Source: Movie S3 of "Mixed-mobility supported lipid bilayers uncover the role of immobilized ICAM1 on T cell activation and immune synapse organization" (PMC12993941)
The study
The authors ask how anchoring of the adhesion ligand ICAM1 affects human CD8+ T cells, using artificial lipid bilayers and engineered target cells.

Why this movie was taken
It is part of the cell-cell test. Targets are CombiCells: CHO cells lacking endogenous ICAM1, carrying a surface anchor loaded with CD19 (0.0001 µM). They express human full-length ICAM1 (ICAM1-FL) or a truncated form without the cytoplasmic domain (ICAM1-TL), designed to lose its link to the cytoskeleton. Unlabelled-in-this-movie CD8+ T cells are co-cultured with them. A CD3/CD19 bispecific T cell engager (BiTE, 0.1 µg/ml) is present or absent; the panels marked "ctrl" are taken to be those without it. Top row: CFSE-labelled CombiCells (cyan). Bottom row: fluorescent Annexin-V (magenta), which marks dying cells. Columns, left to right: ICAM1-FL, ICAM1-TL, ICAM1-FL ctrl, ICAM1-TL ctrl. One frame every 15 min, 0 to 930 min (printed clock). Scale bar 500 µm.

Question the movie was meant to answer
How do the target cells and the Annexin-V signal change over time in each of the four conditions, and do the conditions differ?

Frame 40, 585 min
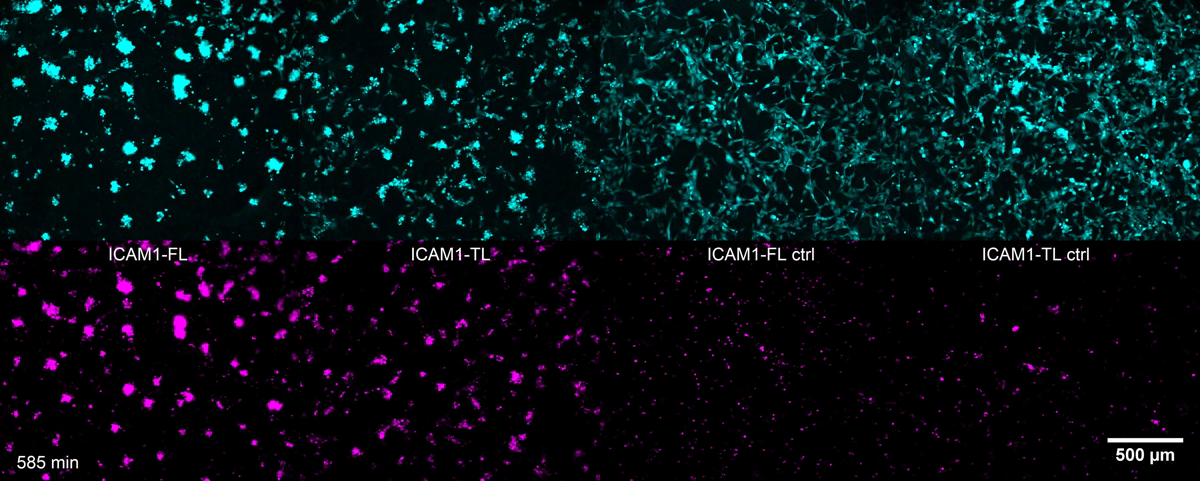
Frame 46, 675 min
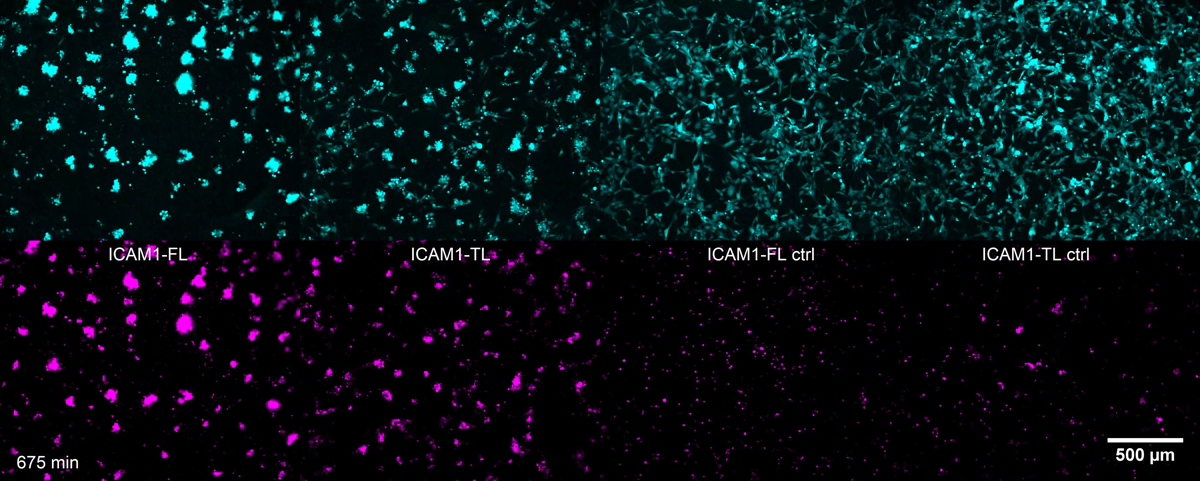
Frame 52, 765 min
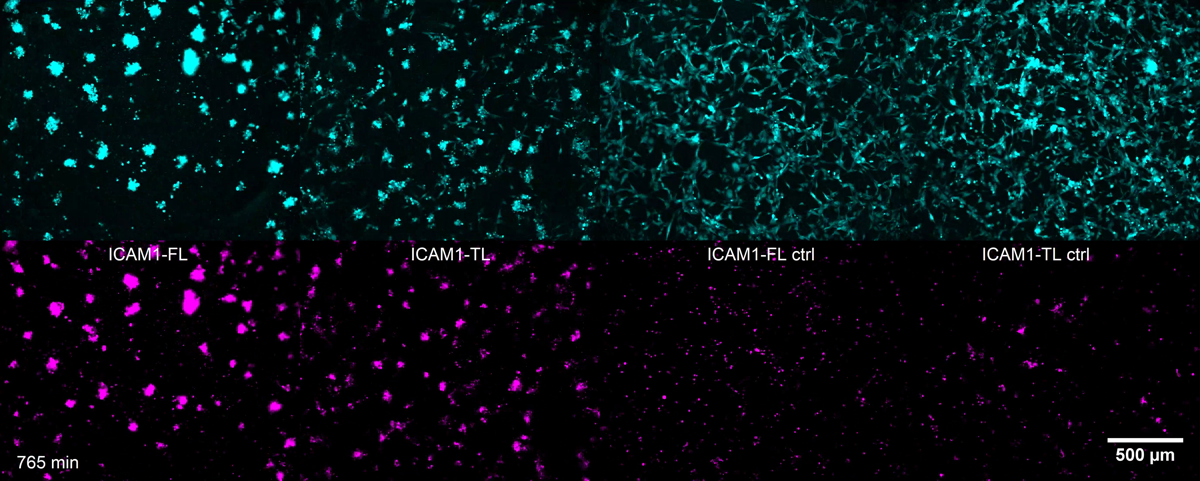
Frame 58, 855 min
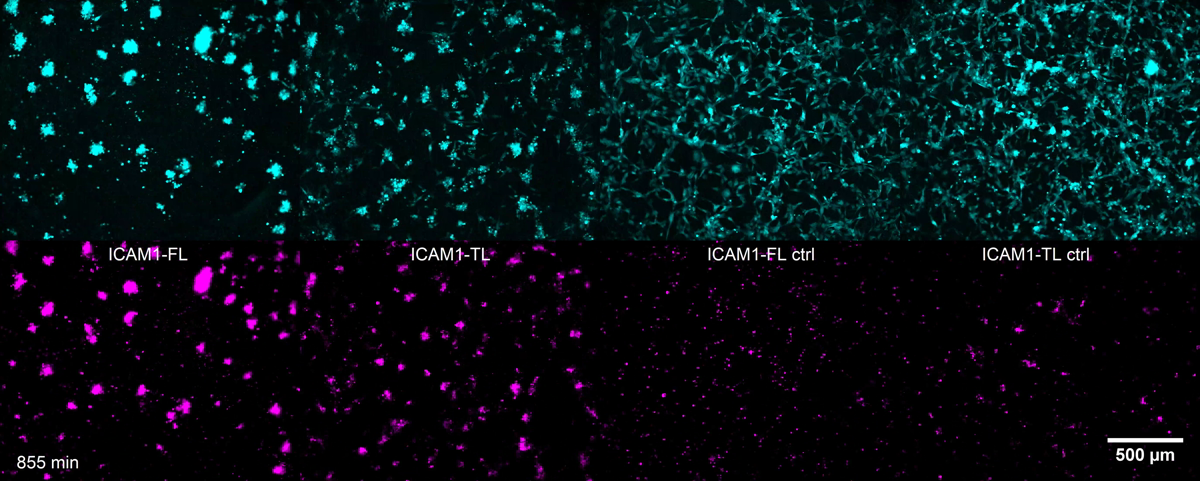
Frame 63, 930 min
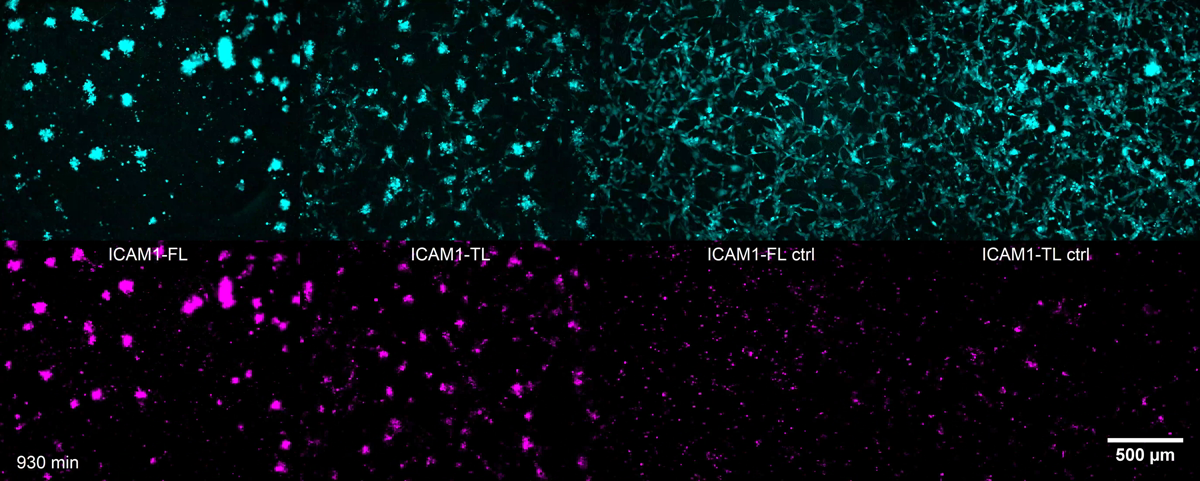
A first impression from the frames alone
A dying cluster closes into a ring and travels several hundred micrometres past stationary neighbours. Seen: a clump moves sideways by about 175 µm between 840 and 855 min and joins others. The group forms a ring by 870 min, then moves about 650 µm to lie beside the largest mass by 930 min, with Annexin-V travelling with it. Most nearby clumps and fragments hardly move, and another clump moves the opposite way between 870 and 900 min. Inference: attached, motile T cells may haul detached targets collectively, or the cluster may lift off and ride a local eddy. The pace, up to about 15 µm per minute, is high for active hauling of so large a load, so passive transport is a serious alternative.

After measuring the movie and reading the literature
Dying cell clump crosses dish, sweeping up debris
In one event in one well, a clump of dying target cells about a tenth of a millimetre wide moved roughly 0.66 mm across the dish in an hour, taking up another clump and probably loose fragments while most nearby clumps barely moved, and the movie cannot show whether attached killer T cells hauled it or fluid rolled it.

This is one event in one ICAM1-FL well with engager, and its cause cannot be tested here: T cells are unlabelled, there are no beads, no motility block, and frames are 15 min apart.

The movement itself is real. A small dying clump that had been creeping rightward steps 77 and then 176 µm per 15 min and runs into a near-stationary neighbour and debris. At 870 min they form one C-shaped mass of about 11,000 µm²; the areas match roughly. It turns and travels about 660 µm in the next hour at 7.7 to 14.6 µm per minute, Annexin-positive throughout. It takes up another clump on the way and stops near the largest mass. The first reader's distances hold; the 'ring' is an open, tumbling C.

The field does not move with it. Drift is at most 0.2 px, and 37 of 43 neighbour steps within 500 µm could be tracked and show no displacement along its path; several of the six others were pieces joining the cluster. One clump moves about 180 µm the other way at the same time.

Does it touch the floor? Of five fragments that were steady until the cluster covered them, four were gone after it moved on, against 68 of 541 elsewhere. Ordinary clumps that shift over fragments leave them. But the four sat under a single footprint, one fragment stayed, two others in the path had gone or faded before the cluster came, and new fragments appear behind it. Its edge is also somewhat softer than other clumps. Floor contact is likely, not proved.

Two explanations remain nearly level. Attached T cells may haul the raft (45%): moving activated mouse CTL average about 14.6 µm per minute, the cluster's fastest step, so speed does not rule this out, and activated NK cells have been seen dragging targets. Or convection rolls a tall, loosened aggregate while flat attached material stays put (40%); pick-up and floor contact fit this equally. The turn and the opposite-moving clump weigh slightly against a simple flow.

The paper uses the movie only for killing and its plot stops at 600 min, before the event; Figs 5, S5 and S6 show no clump motion. Its Methods state 30 min frames where legend and clock say 15, so speeds could be half as large.

The nearest known result is NK cells dragging targets. A multicellular dying raft moved by CD8 T cells would be new, if shown. Labelled T cells, beads near the floor, and an actin or LFA-1 block after clumping would decide it: hauling should stop, rolling should continue with the beads.

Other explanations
(1) Passive rolling or sliding along the floor by thermal or evaporative convection, about 40%. For: tumbling outline, persistent direction, size selectivity, onset on detachment; floor contact and pick-up fit it equally well. Against: roughly 90° turn, an opposite-moving clump about 0.6 mm away, no common displacement of 37 tracked neighbour steps. Attached neighbours would not report a flow, so it is not excluded.
(2) Elastic recoil along an unseen strand toward the large mass, about 9%. For: it stops beside that mass. Against: no strand at high gain; speed stays high over four intervals.
(3) Lift-off and drift in an eddy, about 5%. For: edges softer than the median clump in every frame (51-62 against 63-67) and the softest of all large clumps at 915 and 930 min, although by then it is also merging and saturated. Against: clump and fragment pick-up.
(4) Mis-linked clumps or stitching error, about 1%. Against: rough mass balance, Annexin-V co-travel, drift at most 0.2 px.

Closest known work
Nearest, PMC3945532 (passages opened): activated human NK cells 'occasionally' dragged target cells along after conjugation (data not shown). Same: a lymphocyte displacing an attached target. What would be left as new, only if hauling were proved: CD8 T cells moving a fused, Annexin-positive multicellular raft over 0.66 mm with pick-up.
PMC4011687 (passages opened): moving activated mouse CTL average about 244 nm/s. Same speed range; there the T cells move and the keratinocyte targets hardly do.
PMC7669268 (passages opened): CTL swarm to targets by CCL3/CCL4. Collective T cell behaviour; the passages read report no target-mass transport.
PMC6143661 (abstract only): ICAM-1-LFA-1-dependent CD8 aggregates in tumours; no transport in the abstract.
No paper on T cells hauling a dying cluster was found in ten title/abstract searches, a limited search.

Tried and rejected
- My first reading of a check (five of seven fragments lost exactly at passage, p = 0.015) was wrong: its traces show two of those five disappeared or faded at 870 min, before the cluster arrived. Replaced by the test restricted to fragments present just before passage (4/5 against 68/541; 62/506 and 46/417 at stricter thresholds). An earlier looser count (inside 3/9 kept, outside 136/174) is also superseded.
- Drift or stitching jump: at most 0.2 px.
- Neighbour flow: none in 37 of 43 tracked steps, but the 9 px cap censors fast movers.
- Nearest-object tracking gave many false 200-300 µm steps in FL and TL; replaced by a vanish-and-appear detector, which recovers the visible 176 and 219 µm steps but misses merging ones.
- Edge sharpness for lift-off: inconclusive, leaning slightly towards it.
- ICAM1-FL specificity: one well and one event, TL has fewer large clumps (485 against 997 object-frames); not claimed.

